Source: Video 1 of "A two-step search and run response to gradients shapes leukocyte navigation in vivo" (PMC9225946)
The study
The authors use a two-photon laser to make small wounds in living, anaesthetised zebrafish larvae, film neutrophils before and after, and analyse their movement, shape and actin to ask how they read chemical gradients.

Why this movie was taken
It is part of the basic description of the wound assay. The larva, 3 days post-fertilization, is Tg(mpx:Lifeact-Ruby): its neutrophils carry a red fluorescent peptide that binds actin filaments, shown here in grey. The attractant LTB4 (30 nM) was added to the medium beforehand to mobilise neutrophils from the caudal hematopoietic tissue (CHT) into the ventral fin (VF). Single panel; at the start a vertical line separates CHT (left) from VF (right). The wound is made in the VF partway through; its exact clock time is not given in the caption. The wounded area can be autofluorescent. Two-photon image projections, 20 s apart; printed clock (min:s) runs from 00:00 to 49:40. Scale bar 50 µm.

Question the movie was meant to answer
How do neutrophils in the same tissue move before and after a laser wound, and does their speed, direction or distribution differ?

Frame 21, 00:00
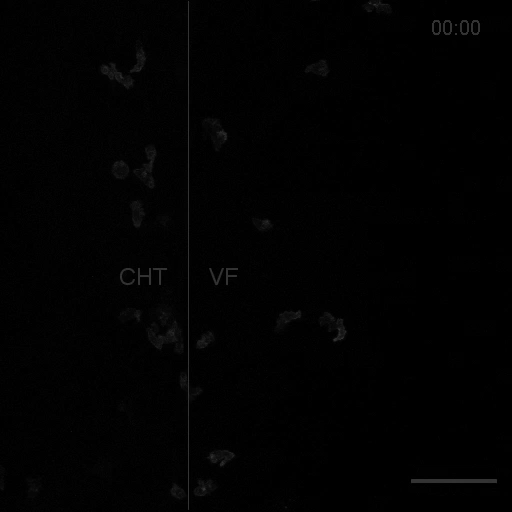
The neutrophils here have left, or are still leaving, the caudal hematopoietic tissue, a blood-forming niche in the larval tail that normally holds a reserve of them, for the thin ventral fin beside it. Bath LTB4, known from other work to act through a G-protein-coupled receptor to drive actin assembly and motility, was added to mobilise them; because it was added to the whole medium, it probably makes cells motile without pointing them to one spot. Lifeact-Ruby shows where each cell keeps its filamentous actin: in a crawling neutrophil, branched actin pushes out the front while actomyosin squeezes the rear. A laser wound in the fin will later add a local source of damage signals, testing whether the same cells change speed, direction or distribution.

For now the tissue looks unwounded, with no bright scar or cluster in the fin. Roughly ten neutrophils are spread through the fin, several near the CHT border, and a similar number remain in the CHT, some crowded together. Most are elongated or lobed, and several fin cells have stronger Lifeact at one edge, suggesting they are polarised; one CHT cell is round, probably resting. Their long axes share no obvious direction, but a single frame cannot show movement.

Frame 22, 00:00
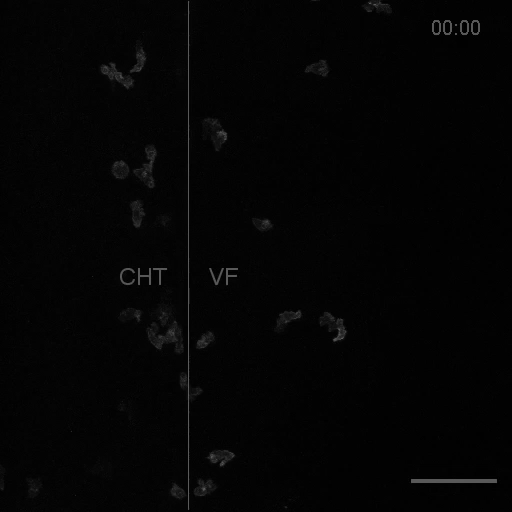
The neutrophils have not moved or changed shape: the clock still reads 00:00, and every cell keeps its outline and position. The stronger Lifeact-Ruby signal is not actin assembly, because the labels and scale bar brighten with it as the movie fades in.

The clearer view does support the earlier reading that several fin neutrophils are already polarised before any wound. The isolated cell in mid-fin tapers toward the CHT and holds its densest F-actin at the opposite, blunter end, and the cell above it near the CHT border has a similar actin-rich patch on its fin-facing side. These could be protruding fronts pointing away from the CHT, but actin also accumulates at the contracting rear of crawling neutrophils in other work, so direction must wait for displacement. The rounded CHT cell shows fairly even Lifeact with no dominant patch, consistent with an unpolarised state.

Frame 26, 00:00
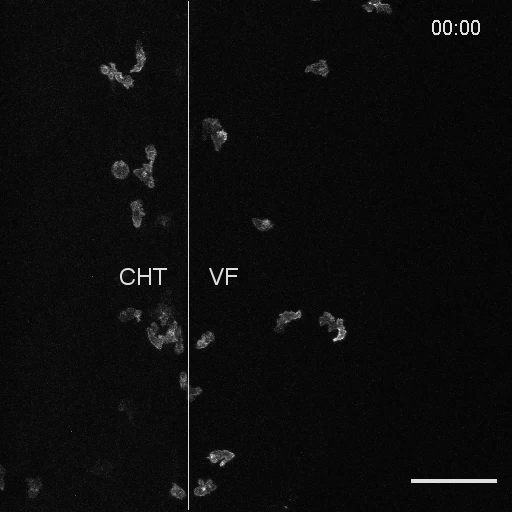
The neutrophils are still at the same instant: the clock reads 00:00 and no cell shifts or reshapes, so the rising Lifeact-Ruby signal is again the movie fading in, not actin assembly. This interval says nothing about speed or direction.

The clearer view extends the evidence for polarity to two neighbouring fin neutrophils farther from the CHT. One is elongated, with a ruffled, actin-rich end away from the CHT and a dimmer end toward it. The other is bent, with its densest F-actin in the lobe farther from the CHT. Their irregular edges suggest active protrusion, although which end leads remains unknown. Fainter cells also show in the CHT; they probably lie deeper or at the edge of the imaged volume, or express less reporter, so brightness differences between cells should not be read as differences in actin content. The fin still shows no wound.

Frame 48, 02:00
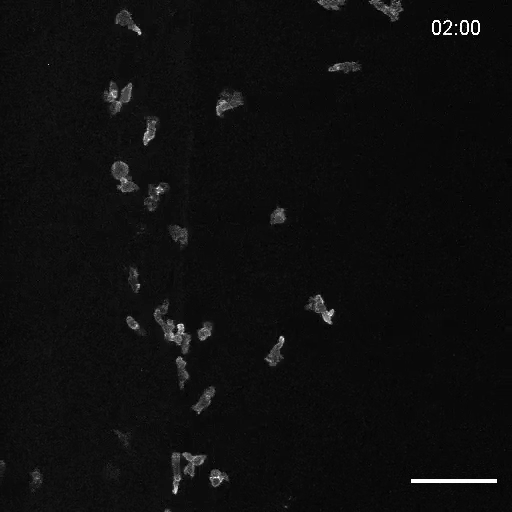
The fin neutrophils are now crawling, each in its own direction, as expected of cells made motile by an attractant spread through the whole medium. Over two minutes their net displacements are about 10–20 µm (roughly 5–10 µm/min). The topmost isolated fin cell moves away from the CHT, the large cell near the border travels mostly along the fin, and the two neighbouring cells move apart. No wound is visible, so this is baseline behaviour.

Displacement now helps identify fronts. The border cell and both neighbours advance away from their densest Lifeact, leaving it as a compact trailing end behind a broader, dimmer body, probably a contracting actomyosin rear. This argues against reading those patches as fronts. The slower mid-fin cell instead moved toward its dense end while rounding up, so actin density alone does not reveal direction.

In the CHT, many cells also shift and reshape, but the round one stays put while another presses against it, supporting an unpolarised, non-migrating state.

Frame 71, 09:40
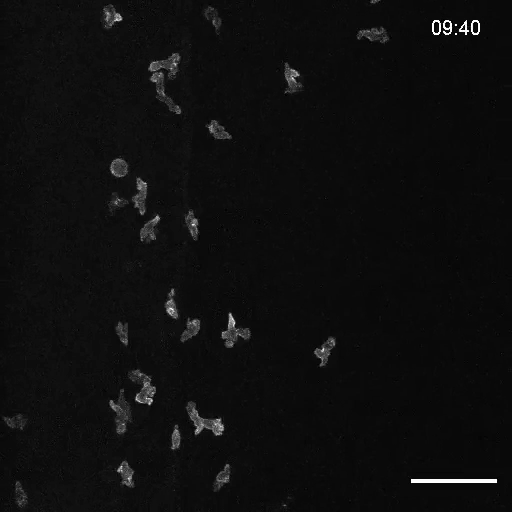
The fin neutrophils keep crawling without converging, which fits cells made motile by bath LTB4 but given no shared target. No scar or cluster is visible, so this is still baseline. Cells hold a course for minutes, then turn. The mid-fin cell, slow earlier, curves steadily toward the CHT for about 60 µm (roughly 8 µm/min), while the large cell near the border runs along the fin, makes a U-turn and heads back. Of the two neighbours, one first nears the CHT and then veers along the fin; the other turns away from the CHT and slows.

The neighbour that veered off keeps a narrow, Lifeact-dense tail through its turn, supporting the reading of a contracting rear. By 09:40 its front has forked into two lobes. Probably competing protrusions let one win and steer the cell, while the rear follows.

CHT neutrophils also shuffle and brush past the round cell, which stays unpolarised and fixed, suggesting that not every cell responds to LTB4.

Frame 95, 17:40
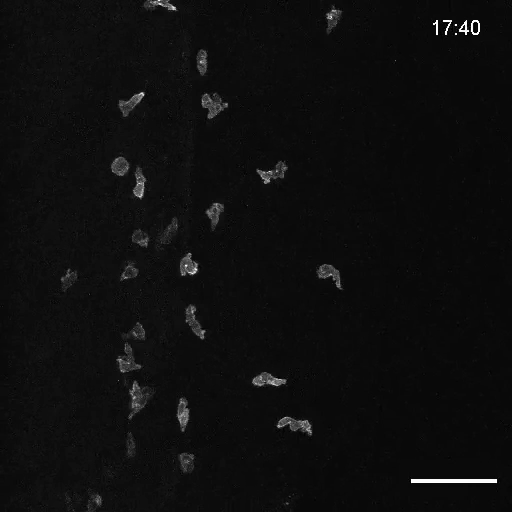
The fin neutrophils are still exploring without a shared target, and no wound is visible. One cell deep in the lower fin crawls steadily away from the CHT, about 50 µm in 8 min (roughly 6 µm/min), while another near the border runs about 65 µm along the fin. A third heads toward the CHT, then turns back. Such mixed headings suggest that each cell's internal polarity, more than any outside gradient, sets its course.

The neutrophil with the forked front supports the competing-protrusions idea: the lobe facing away from the CHT wins and the other disappears. The cell then travels about 45 µm with its narrow, Lifeact-dense tail trailing. Around 15:00 it folds back toward the CHT, and its rear later hooks around behind it. It therefore probably steers a new front through a U-turn instead of swapping front and rear.

The round CHT cell remains fixed, while its neighbours keep moving.

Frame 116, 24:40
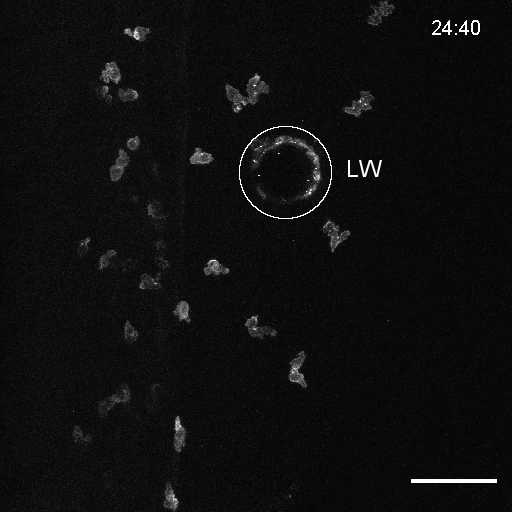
The fin has now been wounded: nothing marks the site at 24:00, faint specks appear at 24:20 and a ring is complete at 24:40. The laser destroyed tissue about 35 µm across, leaving a dark centre and a bright rim that is probably autofluorescent damage, not neutrophil actin. In other work, necrotic tissue at such wounds releases ATP and other damage signals [PMC7372224], so the fin probably now has a local cue.

Until then, wandering continued at a median of about 7 µm/min, with no net drift toward the future wound. The neutrophil that occupied that site crawled away from it, ending about 60 µm off with a narrow tail trailing. Two border cells touched near 20:00, then parted, so contact did not hold them together.

Between 24:00 and 24:20, neutrophils in both fin and CHT shift about as much as they normally do in 80 s, so the clock probably leaves out a pause for the laser. Two cells above the wound and two below are 15–25 µm from where they were at 23:40, broadly toward it, but some of that movement may have preceded the injury and is not evidence of attraction. Several fin cells now look shorter and rounder, perhaps an early effect of the injury on polarity.

Since about 20:40, neighbours have pressed over the round CHT cell. A rounded cell still lies there, but it can no longer be followed singly.

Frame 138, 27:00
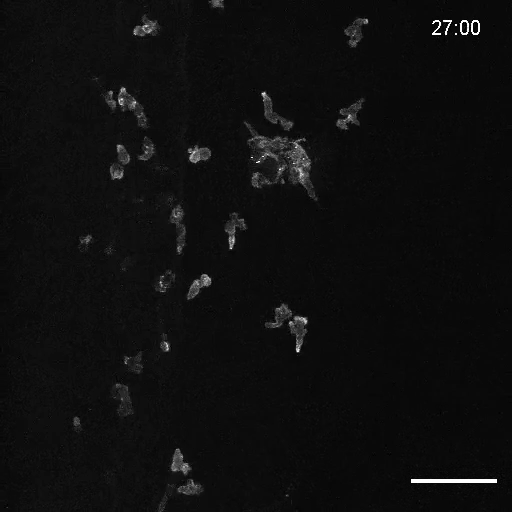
The fin neutrophils respond to the wound in two steps: most first slow down, then run toward it. From 24:40 to about 25:40, median speed is only about 4.5 µm/min in the fin and 3 µm/min in the CHT, against about 7 µm/min before, and cells barely reshape. The pause spans the field, so it is probably a tissue-wide signal; in similar zebrafish wounds a brief calcium wave crosses the tissue [PMC7372224], but this movie does not report calcium. The cell just below the wound is an exception: it straightens and closes on the rim at about 20 µm/min, and at 25:40 its Lifeact is densest at the wound-facing front, probably branched actin driving protrusion.

After 25:40 the other fin cells lengthen and speed up to a median of about 9 µm/min, with a net approach of about 4 µm/min. Damage signals probably now give their polarity a shared target. One cell above the wound enters, leaving a thin trailing tail, while its former neighbour nears the edge. By 27:00 four cells farther below have advanced roughly 15–25 µm, so the cue probably already acts about 100 µm away. The nearest border cell stays put, so response is not simply set by distance. CHT cells drift only weakly wound-ward.

The wound's dark centre narrows from about 30 to 25 µm by 25:40, probably tissue contraction, then partly fills with processes. Neutrophils contribute, but autofluorescence and overlap prevent counting them.

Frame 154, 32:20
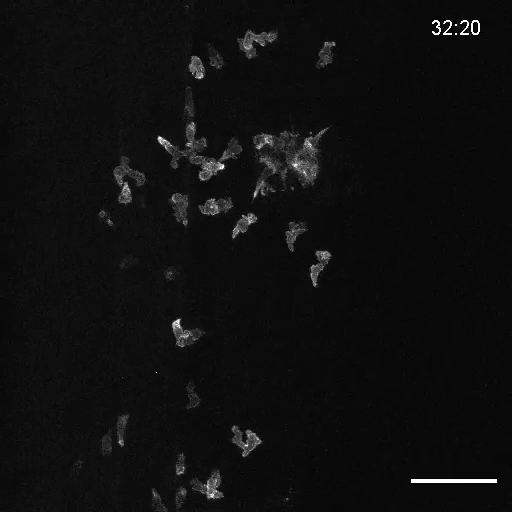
The neutrophils are now accumulating at the wound, and recruitment reaches back into the CHT. By 28:40 the cell above the wound has drawn almost its whole body in. One cell from below arrives near 29:00. Another, on the far side of the wound, holds its place until about 29:00, then stretches in, its front reaching the rim within about a minute and a half. Each leaves a thin tail pointing away from the wound, consistent with a front fixed inside and a rear still to retract.

Three fin cells farther below advance about 40–50 µm wound-ward (7–9 µm/min). Fin cells as a whole keep their pre-wound median of about 7 µm/min but now approach at a net 5 µm/min, so direction changes more than pace; the earlier 20 µm/min burst was not general.

CHT neutrophils, which had drifted only weakly wound-ward, now cross the border beside the wound, and the area of the CHT occupied by Lifeact-bearing cells falls by about a third between 27:00 and 31:40. The cue has probably spread, or arrivals relay it: in other zebrafish wounds, clustering neutrophils make more attractant and so draw in others [PMC7372224]. The formerly static border cell begins edging wound-ward after 30:00, while newcomers gather around it. One border cell farther down seems to turn back.

No cell visibly leaves the wound, whose dark centre keeps filling; overlapping cells and autofluorescence still prevent counting.

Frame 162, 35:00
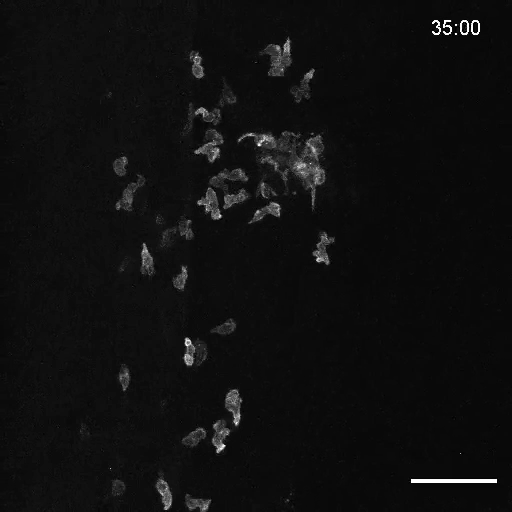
The neutrophils are still accumulating at the wound, but they arrive one at a time and in bursts. The leading cell from below covers little ground until 33:20, then stretches and is mostly inside by 34:00, its front probably reaching about 20 µm/min. A border cell enters from the CHT side near 33:20–33:40. Both trail thin, Lifeact-rich tails, while the tail that earlier pointed away on the far side has gone by 33:20. This supports fronts anchoring first and contractile rears pulling in later.

The pull now clearly includes neutrophils farther above: one advances about 23 µm (9 µm/min) with its tail behind. Others nearly 150 µm below also head broadly wound-ward, though this could be wandering.

Recruitment is uneven. Several border cells crowd 20–40 µm short of the rim, reshaping more than advancing; perhaps neighbours obstruct them or competing cues hold them. One CHT cell travels about 40 µm along the niche without getting any closer to the wound, so motility alone does not ensure guidance.

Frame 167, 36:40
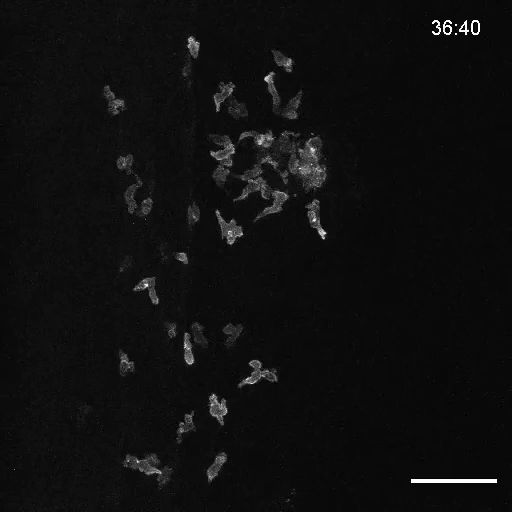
The wound keeps recruiting neutrophils from several sides, and those already inside pack into a denser clump toward its far side. The thin tail hanging below that clump disappears within about 20 s, as expected if a contractile rear snaps in behind an anchored front.

Above the wound, a neutrophil pulls free of its neighbour and sends a long, narrow front wound-ward, moving its body roughly 20 µm (about 12 µm/min) with a Lifeact-dense rear. Below, a many-lobed cell streamlines into a single axis and closes about 17 µm, its dense tail also trailing. Both fit a cue that lets one protrusion win.

The stalled border crowd now splits. Three cells stretch toward the wound, tails behind, so their delay was not lasting unresponsiveness. Another slides about 18 µm past without getting closer, then spreads into several lobes; a further one crawls along the fin away. Far below, three cells advance 15–25 µm broadly wound-ward, strengthening the case for long-range guidance, though one ends up branched, perhaps re-choosing its course.

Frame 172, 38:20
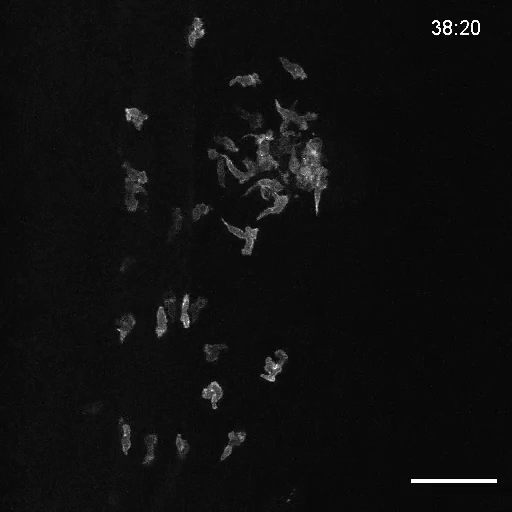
The wound is still recruiting neutrophils and holding them, while farther away their guidance remains patchy. The neutrophil just below the wound pushes its body into the clump by about 37:20, then pulls its rear in slowly: the tail thins to a spike and its tip advances only about 13 µm over the interval. This contrasts with the earlier tail that vanished within about 20 s, so rear release probably depends on how strongly it is anchored. Two cells above the wound meet and extend processes to its edge, tails behind. A border cell elongates and curves wound-ward.

Farther away, a border-zone neutrophil travels up the fin at about 13 µm/min, while a forked CHT cell streamlines and passes it in the opposite direction. The distant branched cell turns a protrusion wound-ward, yet two other distant cells move 10–15 µm away, weakening the case for uniform long-range guidance. Nearer, another border cell's front re-forks, one lobe pointing away.

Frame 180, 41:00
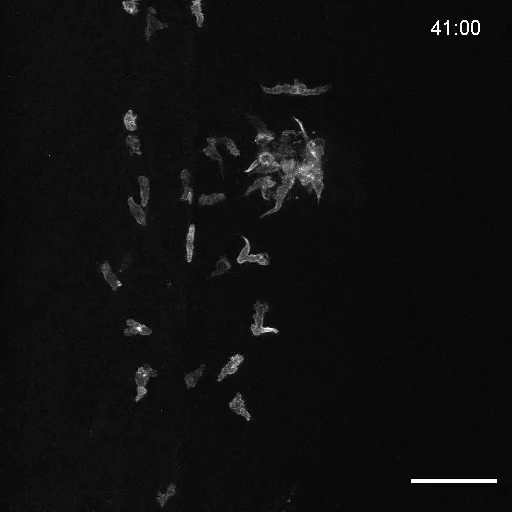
The wound keeps drawing neutrophils in, and the gap between the clump and cells on its CHT side is closing. One cell from below stretches into the clump while its tail tip barely moves, and the cell above leaves a thin, Lifeact-dense tail outside: fronts anchor before rears follow. The older tail beneath the clump still persists. A new Lifeact ring, about 9 µm wide, could be phagocytosis or simply a cortex seen end-on.

Farther below, three fin cells advance about 18–25 µm wound-ward (7–9 µm/min), restoring some support for long-range guidance. The branched one commits to its wound-facing lobe, while a dense side process shrinks, probably its rear. A border-zone cell loses a side lobe and runs up the fin at about 15 µm/min.

Guidance remains imperfect. The re-forked cell follows its away-facing lobe before turning sideways, two dim cells move away, and two cells above line up end to end, skirting the wound.

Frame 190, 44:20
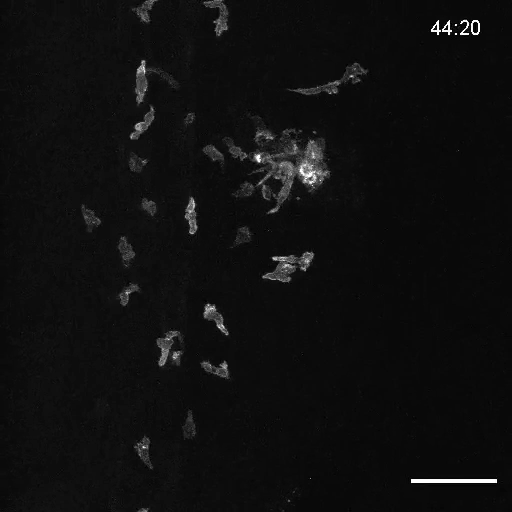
The wound still holds its neutrophils, but guidance outside it is loosening. Within the clump, the spike above and the older tail beneath are gone by 44:20, so slow-releasing rears do eventually retract. The earlier Lifeact ring, on the clump's CHT side, closes between 41:40 and 42:20 into a very bright spot about 3 µm wide that stays put. Separately, Lifeact rises from about 41:40 on the clump's far side, resolving into ring-like outlines. These could be phagocytic cups, the first perhaps closing on debris, or dense cortices of rounded or contracting cells, though overlap and autofluorescence could contribute. On the CHT side, a border cell moves about 20 µm toward the clump while others string out almost to its edge.

The formerly branched cell first follows its wound-facing lobe at about 10 µm/min, then turns sideways near 43:00 beside the bent cell. Both now point away from the CHT, passing below the wound. The end-to-end strand above also slides past, about 20 µm. Perhaps the gradient is weakening or crowded arrivals are distorting it. Yet two deeper fin cells still approach at 5–7 µm/min, while a dim border cell retreats about 28 µm.

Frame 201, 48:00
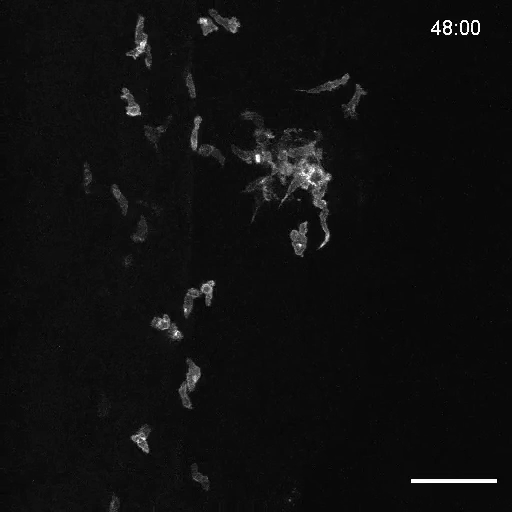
The wound still redirects some individual neutrophils, but it no longer pulls the surrounding cells in as a group: fin cells outside it show almost no net approach (0.4 ± 0.5 µm/min, against about 5 µm/min soon after wounding), and Lifeact at the wound now rises only slightly. The cue is probably fading, or the cells have adapted to it. Two exceptions are the cells that were sliding past below, which change course after about 46:00. The leader swings its front through roughly a right angle, then stretches to the clump's edge between 47:20 and 48:00. Its front probably reaches about 20 µm/min, while its Lifeact-dense tail tip moves only several micrometres. Its partner separates and rounds up, then raises a lobe wound-ward. Probably the leader corrected its heading by bending an existing front rather than making a new one at its rear.

A dim cell from below also reaches the clump, leaving a thin spike. The far-side Lifeact ring persists around a clearer dark centre, but phagocytosis remains unproven.

Guidance is selective: a border cell travels about 50 µm up the fin (13 µm/min), passing the wound without turning toward it. Above the wound, the end-to-end pair separates, and its leading cell turns back down.

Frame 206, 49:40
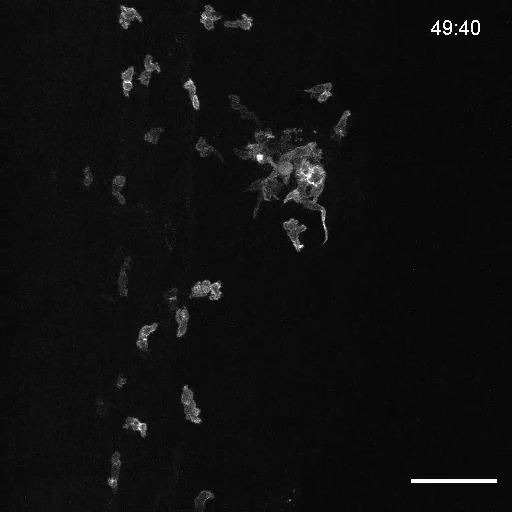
The wound still holds its neutrophils at the end of the movie, but few cells outside are converging on it, and entry is less decisive than I described. The leader from below had not settled into the clump: by 48:20–48:40 its front lies apart, bent toward the CHT, and re-engages only around 49:00. Its tail then thins to a dense Lifeact strand whose tip barely moves, so an anchored rear probably stretches as the front pulls. Its partner gathers F-actin at its rear behind a broad, lobed wound-facing front, a sign of repolarisation with little advance yet.

Above the wound, one cell moves about 15 µm wound-ward (9 µm/min). Elsewhere guidance fails: the border cell continues up the fin at about 13 µm/min, and a dim cell at the clump's edge stretches about 12 µm outward, possibly starting to leave. The far-side ring persists, as does the compact bright spot on the clump's CHT side, still without proof of phagocytosis.

Overall, wandering neutrophils paused briefly after the wound, then became concentrated there mainly by redirecting their courses, with bursts of speed and many exceptions, until net approach faded.

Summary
Bath LTB4 keeps neutrophils crawling without giving them a shared target; a local wound then supplies one. From 00:00 to 24:00, fin cells wandered in mixed directions at a median of about 7 µm/min. They turned by forking or bending their fronts, usually with a narrow, Lifeact-dense tail behind, probably the contracting actomyosin rear. The laser wound appeared between 24:00 and 24:40. Most cells in fin and CHT then nearly paused until about 25:40, before fin cells lengthened and ran: by 27:00 one had closed on the rim at about 20 µm/min and two had reached or entered it. Damage signals probably spread from the wound, perhaps relayed by early arrivals. By 32:20, cells were crossing from the CHT side, and by 38:20 the wound held a dense clump with arrivals strung around it. Entering cells anchored their fronts before pulling in their rears. Accumulation levelled off after about 40:00, and by 44:20–49:40 cells outside showed almost no net approach, although a few corrected course late. At 49:40 the clump persisted.

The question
The movie answers this for one larva. Distribution changes clearly: neutrophils are scattered through the fin at 00:00 and 09:40, but concentrated at the wound at 32:20, 38:20 and 49:40. Direction also changes: net movement of fin cells toward the site is about zero before the wound (0.1 ± 0.3 µm/min), about 5 µm/min from 27:00 to 32:20, and about zero again after 44:20. Speed changes in phases: a median of about 7 µm/min before, 4.5 in the minute after 24:40, about 9 until 27:00, then back to 7; it falls to 5–6 after 41:00. These are automated 20 s steps in projections. Only about 20 to 30 steps cover each of the first two post-wound phases, and the clock seems to omit a pause for the laser. There is no unwounded control, so more larvae would be needed.

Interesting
1. The pause before the run includes the CHT (about 3 µm/min against 7.5). A tissue-wide signal such as the calcium wave seen in similar wounds [PMC7372224] could stall cells while they sample the new cue; a direct effect of the laser is another possibility. I am fairly sure of the pause, not its cause. Imaging calcium and Lifeact together, with sham laser exposure, would test this.

2. A Lifeact ring about 9 µm wide appears on the clump's CHT side at about 40:20 and closes by 42:20 into a bright spot that lasts to the end. Other rings form on the far side and persist around darker centres. They could be phagocytic cups or the cortices of rounded or contracting cells; autofluorescence may contribute. My confidence in phagocytosis is low. Labelling debris and membranes, and imaging unlabelled wounded siblings, would separate these.

3. Rear release varies: one tail vanished within about 20 s (by 35:20), while others lingered for minutes (38:20, 49:40). Adhesion or actomyosin contraction may limit entry. I am confident of the difference, not the cause. Imaging myosin II and mildly inhibiting it or integrins would test this.

4. Guidance is selective and fades: a border cell ran up the fin at about 13 µm/min past the wound (44:20–49:40), while others responded late. Receptor desensitisation, tissue tracks or a weakening, patchy cue could explain this. Tracking cells in LTB4-receptor mutants, with and without bath LTB4, would test the receptor's part.

